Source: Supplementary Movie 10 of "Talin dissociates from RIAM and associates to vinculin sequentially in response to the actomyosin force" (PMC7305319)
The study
The authors use purified proteins, with no cells, to test how actomyosin force acts on the adhesion protein talin and its partners RIAM and vinculin. Minimal talin constructs, which end in an actin-binding domain, are coated on glass in disks 5 µm in diameter; actin and myosin II in solution can self-assemble and pull on them.

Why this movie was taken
It tests the talin construct containing the R11 bundle, which has one vinculin-binding site and also a RIAM-binding site. Three panels, all showing only EGFP-vinculin head (Vh, 100 nM) in the ImageJ fire colour scale (dark blue low, yellow-white high): left, Vh without actomyosin; middle, Vh with actomyosin (AM: 2.4 µM actin, 50 nM myosin); right, Vh with actomyosin and 3 µM mCherry-RIAM 1-306. Actin and RIAM are not displayed. One image every 60 s, printed clock 0 to 2220 s. Scale bar 10 µm.

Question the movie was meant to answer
How does Vh fluorescence on R11-coated disks change over time, and does it differ between the three conditions?

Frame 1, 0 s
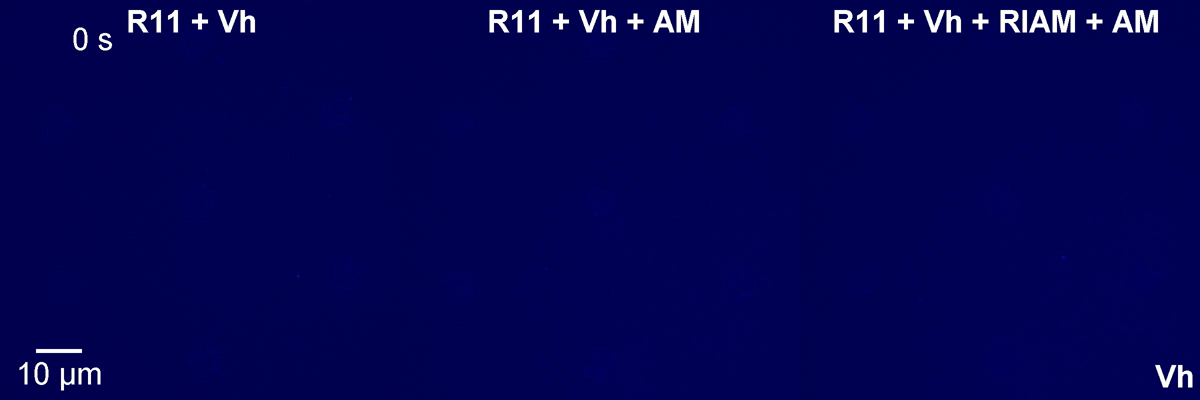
Talin links integrins to actin in cell adhesions, and its rod is a chain of helical bundles that force can unfold. R11 is one of these. While it is folded, its single vinculin-binding helix is packed in the core. RIAM, by contrast, is known from other work to bind folded bundles, so the two partners may favour opposite states of the same domain. Here the construct is anchored to glass at one end and offers its actin-binding domain to the solution. Actin filaments moved by myosin II could grip that domain, stretch R11 and expose the helix. Vh lacks vinculin's autoinhibitory, actin-binding tail, so Vh gathering on a disk should report exposed talin sites rather than capture by actin. The three conditions ask whether Vh binds without force, whether actomyosin promotes binding, and whether RIAM holds R11 shut.

At 0 s, R11 has captured very little Vh in any condition. Even after brightening, the disks rise only barely above the free 100 nM Vh in solution, and no condition clearly leads. Most R11 is therefore probably still folded, although Vh may simply have had too little time to bind. The faint disk signal could be a few accessible sites or nonspecific adsorption. With actin and RIAM not displayed, this frame cannot show whether a contractile network has formed or RIAM is bound.

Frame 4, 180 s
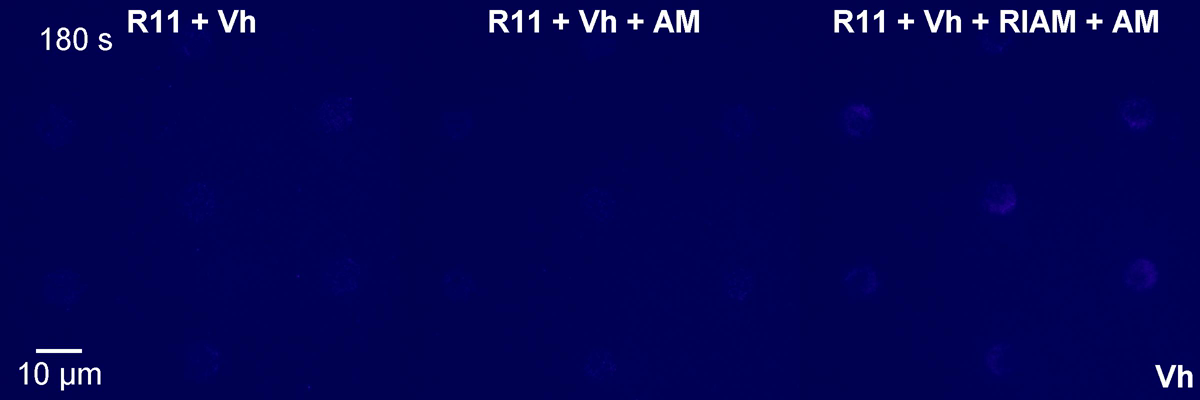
R11 begins to capture Vh abruptly where actomyosin and RIAM are both present. These disks are still weak at 120 s, with a small patch on one, but by 180 s all are clearly Vh-enriched. Binding is uneven, concentrated in arcs and patches toward disk edges. Uneven pulling by a contractile network could explain this, since filaments gripping talin from one side would expose helices locally, but actin is not displayed.

Without actomyosin, the disks gain only faint speckles, probably a few sites accessible without force or weak adsorption. Actomyosin alone has not raised Vh above that, so its network may not yet be pulling effectively.

This early lead argues against RIAM simply holding R11 shut. RIAM might leave a stretched R11, or stay bound while Vh enters, or alter how well force opens it. A different assembly time for each network could produce the same lead, so the order may yet change.

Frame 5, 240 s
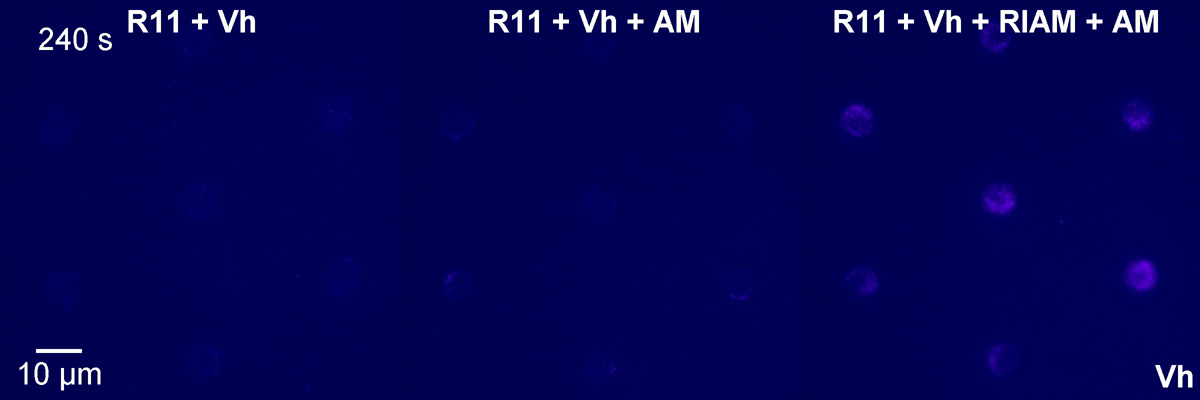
With actomyosin and RIAM, R11 is now capturing Vh quickly and over most of each disk. The earlier edge arcs have brightened and binding has spread inward within 60 s. One disk is almost filled, while others still favour the side where capture began. This suggests that more talin molecules are being stretched as the pull extends across the coated area, with bound Vh probably helping to keep exposed helices from refolding, as known from other work.

Actomyosin alone now shows its first sign of capture: small Vh crescents at the edges of a few disks, while the rest stay near the no-actomyosin level. These resemble the early patches seen with RIAM, so the same force-driven opening may be starting here about one to two minutes later. That would favour a difference in network timing over a RIAM effect on R11, but does not settle it. Without actomyosin, Vh remains as faint speckles, so time alone has not opened R11 appreciably.

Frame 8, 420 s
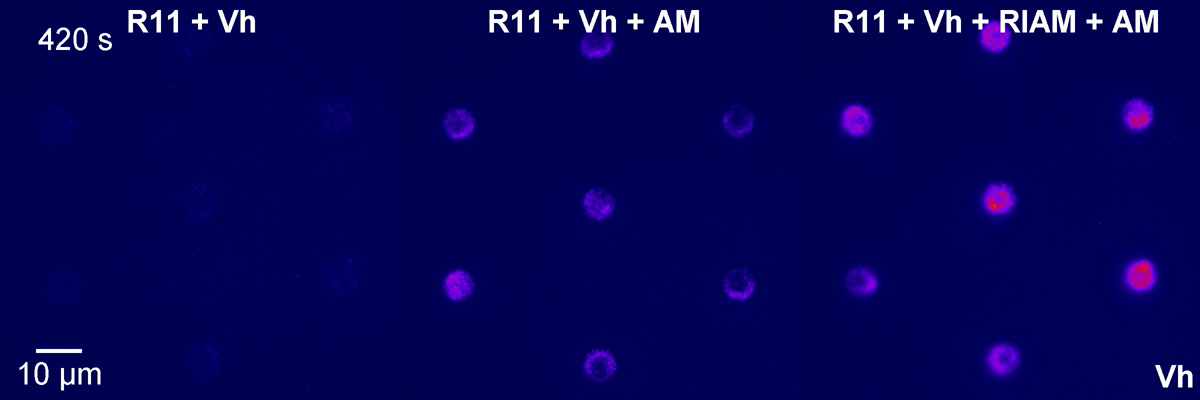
With actomyosin alone, R11 now opens to vinculin on every disk, which supports force as the trigger. Vh first lengthens its edge arcs, forming near-complete rings on some disks by 360 s. It then wholly or partly fills three interiors by 420 s, the fastest step of the interval, while the other disks remain ring-like. Talin at the rim is probably pulled first, with the load reaching the centre as the network engages more molecules. This fits the authors' companion movie of R11 with labelled actin, where actin first gathers as rings and one-sided arcs at disk edges, and Vh then appears at the rim. RIAM on those disks is richest at the centre before the pull, so a denser coating at the rim is a less likely cause.

With RIAM, Vh accumulates at an almost constant pace throughout the interval, as if newly pulled talin were being supplied steadily. Two disks lag and stay one-sided, perhaps because their networks pull only part of them. Actomyosin alone now resembles this condition at about 240–300 s, so the delayed-start explanation gains weight, although a RIAM effect on opening remains possible. Without actomyosin, Vh creeps up only very slightly, so Vh at this concentration does not appreciably open R11 by itself.

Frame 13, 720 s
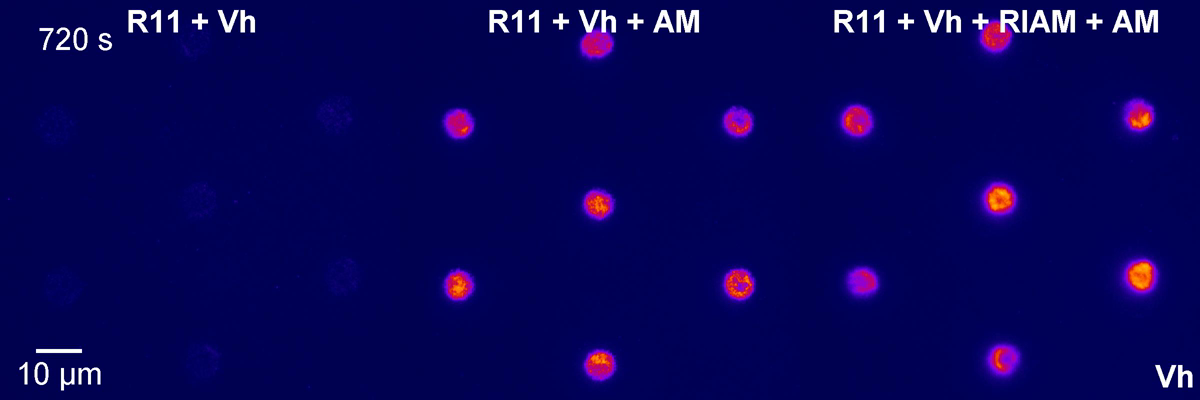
With actomyosin alone, R11 keeps opening and largely catches up with the RIAM condition, with mean Vh at 720 s about 94% of the level with RIAM. Vh fills the remaining ring-like disks from the rim inward, fastest between 420 and 540 s, then accumulates more slowly. By 720 s every disk is strongly enriched, though a few centres still lag, so the pull has probably reached most of the coated area.

With RIAM, Vh keeps its earlier steady pace until about 540 s and slows only modestly afterwards. Actomyosin alone thus starts later but climbs more steeply, which is why the gap closes. Some RIAM disks remain the most Vh-rich in the field, while the two one-sided disks fill slowly, and the weaker of them now trails every actomyosin-alone disk. Differences between disks thus rival the difference between conditions, favouring network timing and local pulling over a RIAM effect on R11.

RIAM, in 30-fold excess over Vh, clearly does not block vinculin binding to pulled R11. Stretching may unfold its binding site and release it, but RIAM is not displayed. Without actomyosin, R11 still captures almost no Vh.

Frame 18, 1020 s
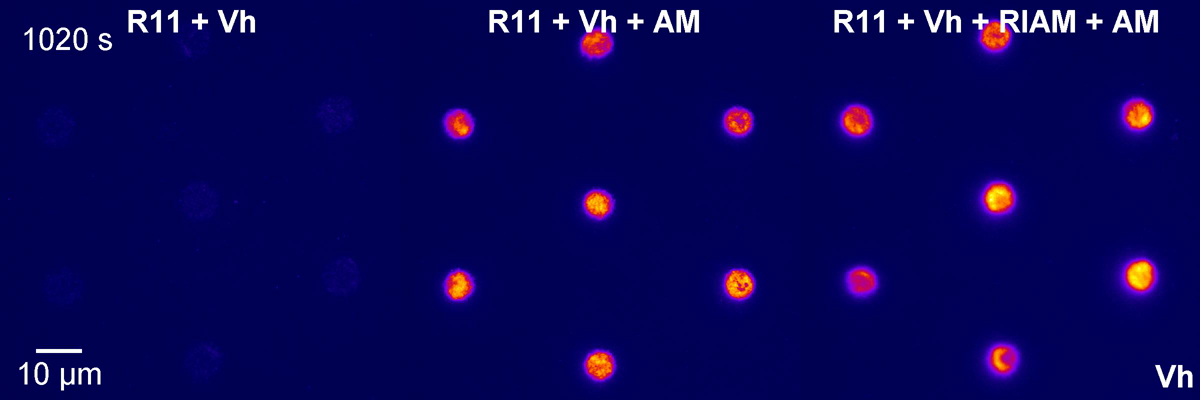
R11 is now in a slow phase of opening in both actomyosin conditions: Vh rises by about 35% over the 300 s in each, with none of the abrupt captures seen earlier and no clear plateau yet. Since each R11 has only one vinculin site, the continuing rise suggests that more talin molecules are still being opened. The supply of stretched talin probably sets the pace, as filaments re-grip and pull molecules missed before.

Vh gains mostly within the existing pattern. With RIAM, the richest disks brighten further, while one keeps its crescent and another stays weak despite some gain; with actomyosin alone, small Vh-poor spots persist. Such patterns suggest that R11, once opened, stays open while force spreads only slowly into poorly pulled regions. In single-molecule work, bound vinculin head keeps talin domains from refolding (PMC4941051), but the pattern does not show whether individual Vh molecules stay or exchange. Uneven coating could also contribute.

The two conditions rise together and overlap, so RIAM still shows no clear inhibition. Without actomyosin, Vh has crept up steadily but after 17 minutes is only about 4% of the level with force. Slow spontaneous opening or weak adsorption could explain that trace, but not the capture seen with actomyosin.

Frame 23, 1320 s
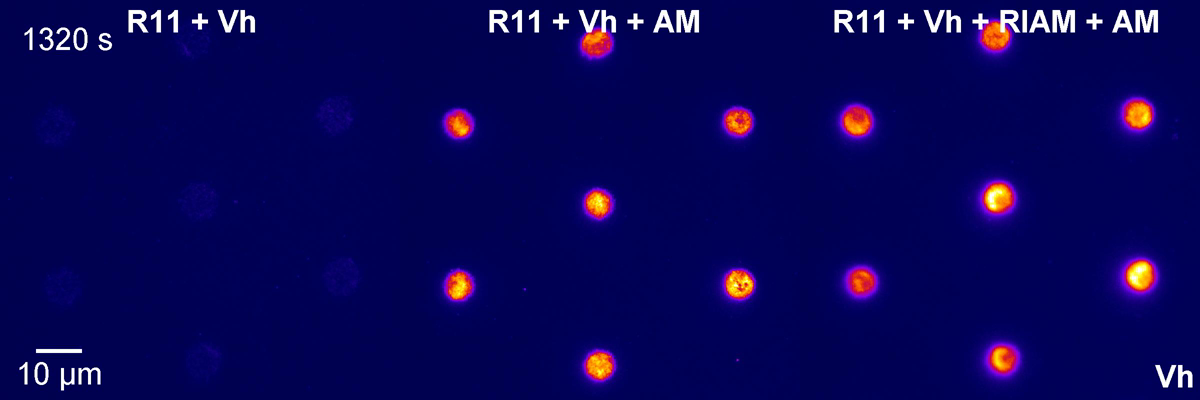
R11 is still opening in both actomyosin conditions, more slowly than before: Vh rises by about 16% with actomyosin alone and 18% with RIAM over the 300 s. Every disk shares in the gain, but the proportionally largest gains are in regions that had lagged. In the RIAM condition, the weak disk gains about a third, mostly before 1200 s, and Vh gradually encroaches on the poor side of the crescent-shaped disk. These areas therefore do contain R11 that can open, so missing talin cannot fully explain their weakness. Probably filaments are gradually engaging molecules there that were poorly pulled before. The crescent is thus not fixed: it fills, only slowly.

With actomyosin alone, Vh still accumulates across all disks while the small poor spots persist, perhaps marking gaps in coating or pull. The slowing could mean that fewer mechanically reachable sites remain empty, or that opening is becoming balanced by Vh loss; total Vh cannot distinguish these.

The richest RIAM disks also keep gaining, so RIAM does not cap Vh binding below the level reached without it. Without actomyosin, R11 remains essentially closed to Vh.

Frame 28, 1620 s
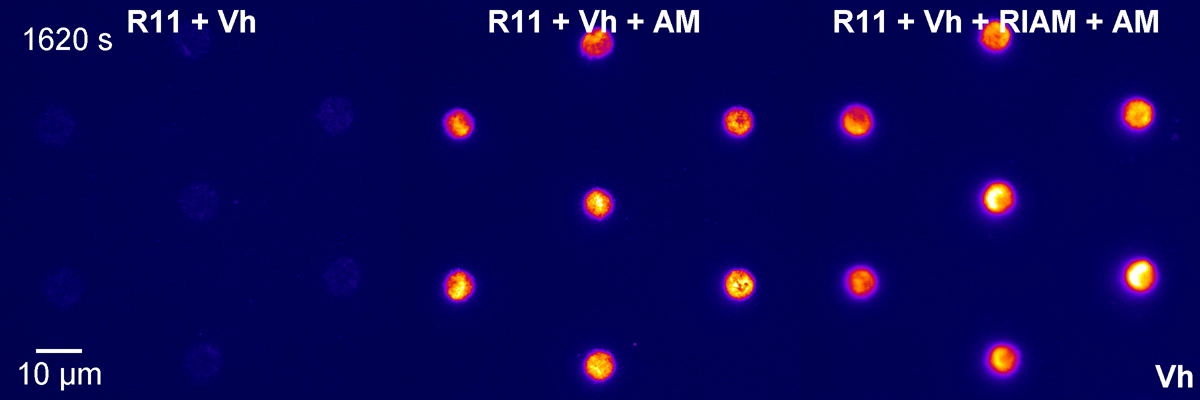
R11 opening has slowed toward a plateau in both actomyosin conditions, with Vh up only about 6–8% over the 300 s and no abrupt step. With RIAM, the gain is spread widely: the richest disks still accumulate Vh on sides that were already rich, and the weak and crescent-shaped disks gain about as much, with the poor side of the crescent still filling. Closed R11 therefore probably remained even in well-engaged areas as well as in lagging ones. Parts of the two richest disks have reached the top of the display scale, so further gain there may be hidden.

With actomyosin alone, Vh rises by nearly the same fraction and its poor spots stay in place. Most R11 that this network can reach is probably occupied, with new opening now rare. The poor spots suggest local gaps in coating or pull; they do not tell whether individual Vh molecules stay bound or exchange on R11 that is held open.

RIAM still does not prevent vinculin binding, and the two conditions slow together. Without force, R11 stays essentially closed to Vh after 27 minutes.

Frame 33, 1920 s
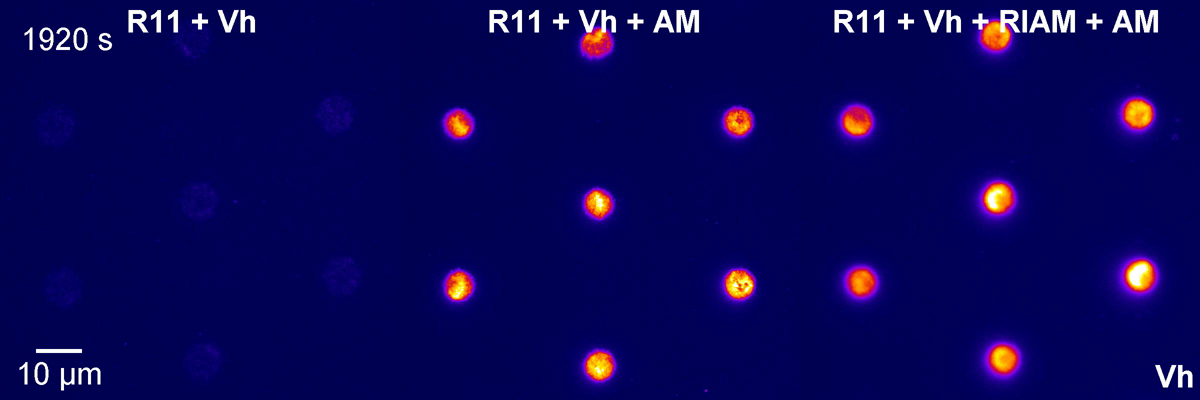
R11 has nearly stopped opening to vinculin: mean Vh rises by only 2–3% over the 300 s in either actomyosin condition. With actomyosin alone, a few disks still gain slightly, and the pattern within each disk, including the poor spots, is unchanged. With RIAM, the two lagging disks account for most of the gain. The crescent-shaped disk is now close to even, because its poor side has gained about a fifth while its rich side has held steady. The poor side therefore held R11 able to open late, rather than lacking talin, and Vh did not simply move over from the rich side.

The plateau suggests that few closed R11 molecules remain within mechanical reach, but a network that has stopped contracting could also end new opening, and with actin not displayed these cannot be separated. The absence of visible loss means that opened R11 stays occupied, whether by the same Vh molecules or by exchange with free Vh.

RIAM still allows high Vh occupancy. Without actomyosin, R11 has gained only a trace of Vh after 32 minutes.

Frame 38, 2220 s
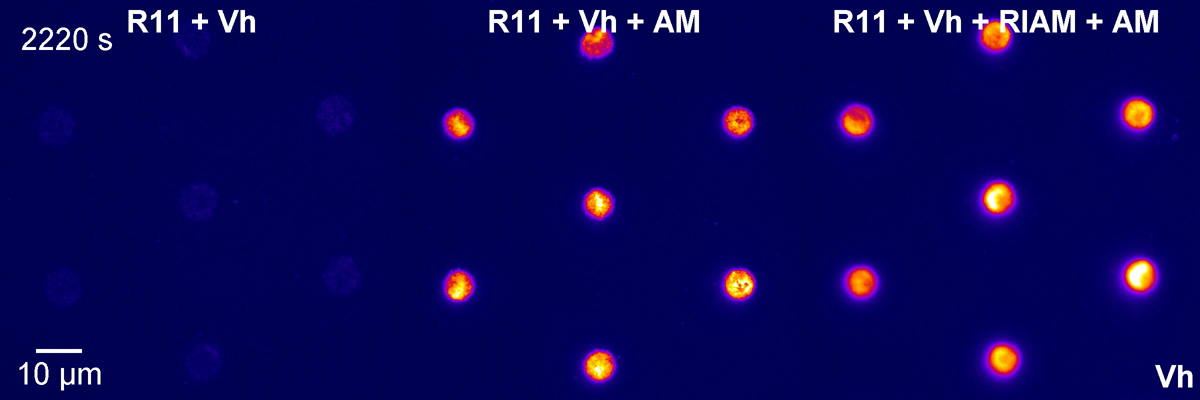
R11 is now close to a steady state in both actomyosin conditions: mean Vh changes by about 1% over the last 300 s. With RIAM, the last slow filling leaves the former crescent almost even across its disk, while the richest disks keep a brighter side; with actomyosin alone, the poor spots remain. Opened R11 therefore stays occupied, either because bound Vh prevents refolding or because tension persists; removing myosin or free Vh would help separate these.

Over 37 minutes, R11 captured Vh strongly only with actomyosin. Without it, Vh crept up to less than 4% of that level, so time alone does not make the site available and force is the likely cause. RIAM neither blocked this capture nor lowered its final level. Its earlier start could still reflect network timing, and the softer disk edges there, possibly from focus, make small brightness differences unreliable. Probably stretching destroys the folded surface RIAM binds, releasing it as vinculin enters. This movie cannot show RIAM leaving, but in the authors' companion movie with 100 nM RIAM, RIAM on R11 disks falls by about 40% while Vh rises on the same disks, which supports the idea.

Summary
Talin's R11 bundle hides one vinculin-binding helix while folded. Actomyosin pulling on the construct's actin-binding domain probably unfolds R11 and exposes that helix, so Vh gathering on the disks reports opened talin. At 0 s, R11 had captured almost no Vh in any condition. With actomyosin and RIAM, capture became clear on all disks between 120 and 180 s, began in edge arcs, covered most of each disk by 240 s and then rose at a nearly constant pace to about 540 s. With actomyosin alone, crescents appeared at about 240 s, became rings on some disks by 360 s and filled some interiors by 420 s, followed by a steeper climb. By 720 s the two conditions largely overlapped, and both reached half of their final level at about 640 s. Vh then rose more slowly in both, by similar fractions, and neared a plateau at about 1620–1920 s. It stayed there to 2220 s without visible loss, so opened R11 remained occupied, whether by stable binding or by exchange under continued tension. Without actomyosin, Vh crept up steadily but stayed below 4% of the level with force.

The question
Vh on R11 gains only a trace over 37 minutes without actomyosin, but rises strongly with it, with or without RIAM, then plateaus. The 0, 240, 1020 and 2220 s frames show this. The movie clearly answers how Vh changes and that actomyosin is required. RIAM, even at 3 µM, does not prevent Vh binding or visibly lower its final level. The same assay can reveal inhibition: in the companion movie on R1-R2-R3, 0.5 µM RIAM leaves Vh binding much weaker. The earlier start with RIAM at 120–240 s comes from one field per condition and could reflect network timing. Bright areas at the top of the scale could hide small differences. Force is the likely cause, though myosin-free actin is not shown, and RIAM's fate is invisible here; in a companion movie RIAM leaves R11 disks as Vh enters.

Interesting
First, R11 opens from disk edges, often on one side, before the interior fills (180–420 s). Local pulling by the network probably loads rim talin first: in a companion movie actin itself starts as rings and arcs at the edges of R11 disks, where RIAM shows no denser rim coating. I am sure of the pattern and fairly confident of the cause. Imaging actin and labelled talin on these same disks would test it.

Second, capture starts about two minutes earlier with RIAM. RIAM might alter R11 opening or network assembly, but timing varies far more than this without it: in the companion R11 movie with actomyosin alone, capture began at about 9 minutes on one disk and 18 on others in the same field. Chance variation is therefore the likelier reading. Replicate fields with actin displayed, and a RIAM mutant unable to bind R11, would separate these.

Third, unevenness has different fates. The crescent on one RIAM disk fills until its poor side nearly matches its rich side by 2220 s, so that side held R11 that opened late, probably because pull arrived late. The small poor spots with actomyosin alone never fill, perhaps because coating or pull is missing there. I am confident of both patterns, not the mechanism. Labelled talin would show whether the spots are coated, and photobleaching Vh or inhibiting myosin at plateau would show whether occupancy needs exchange or continued tension.

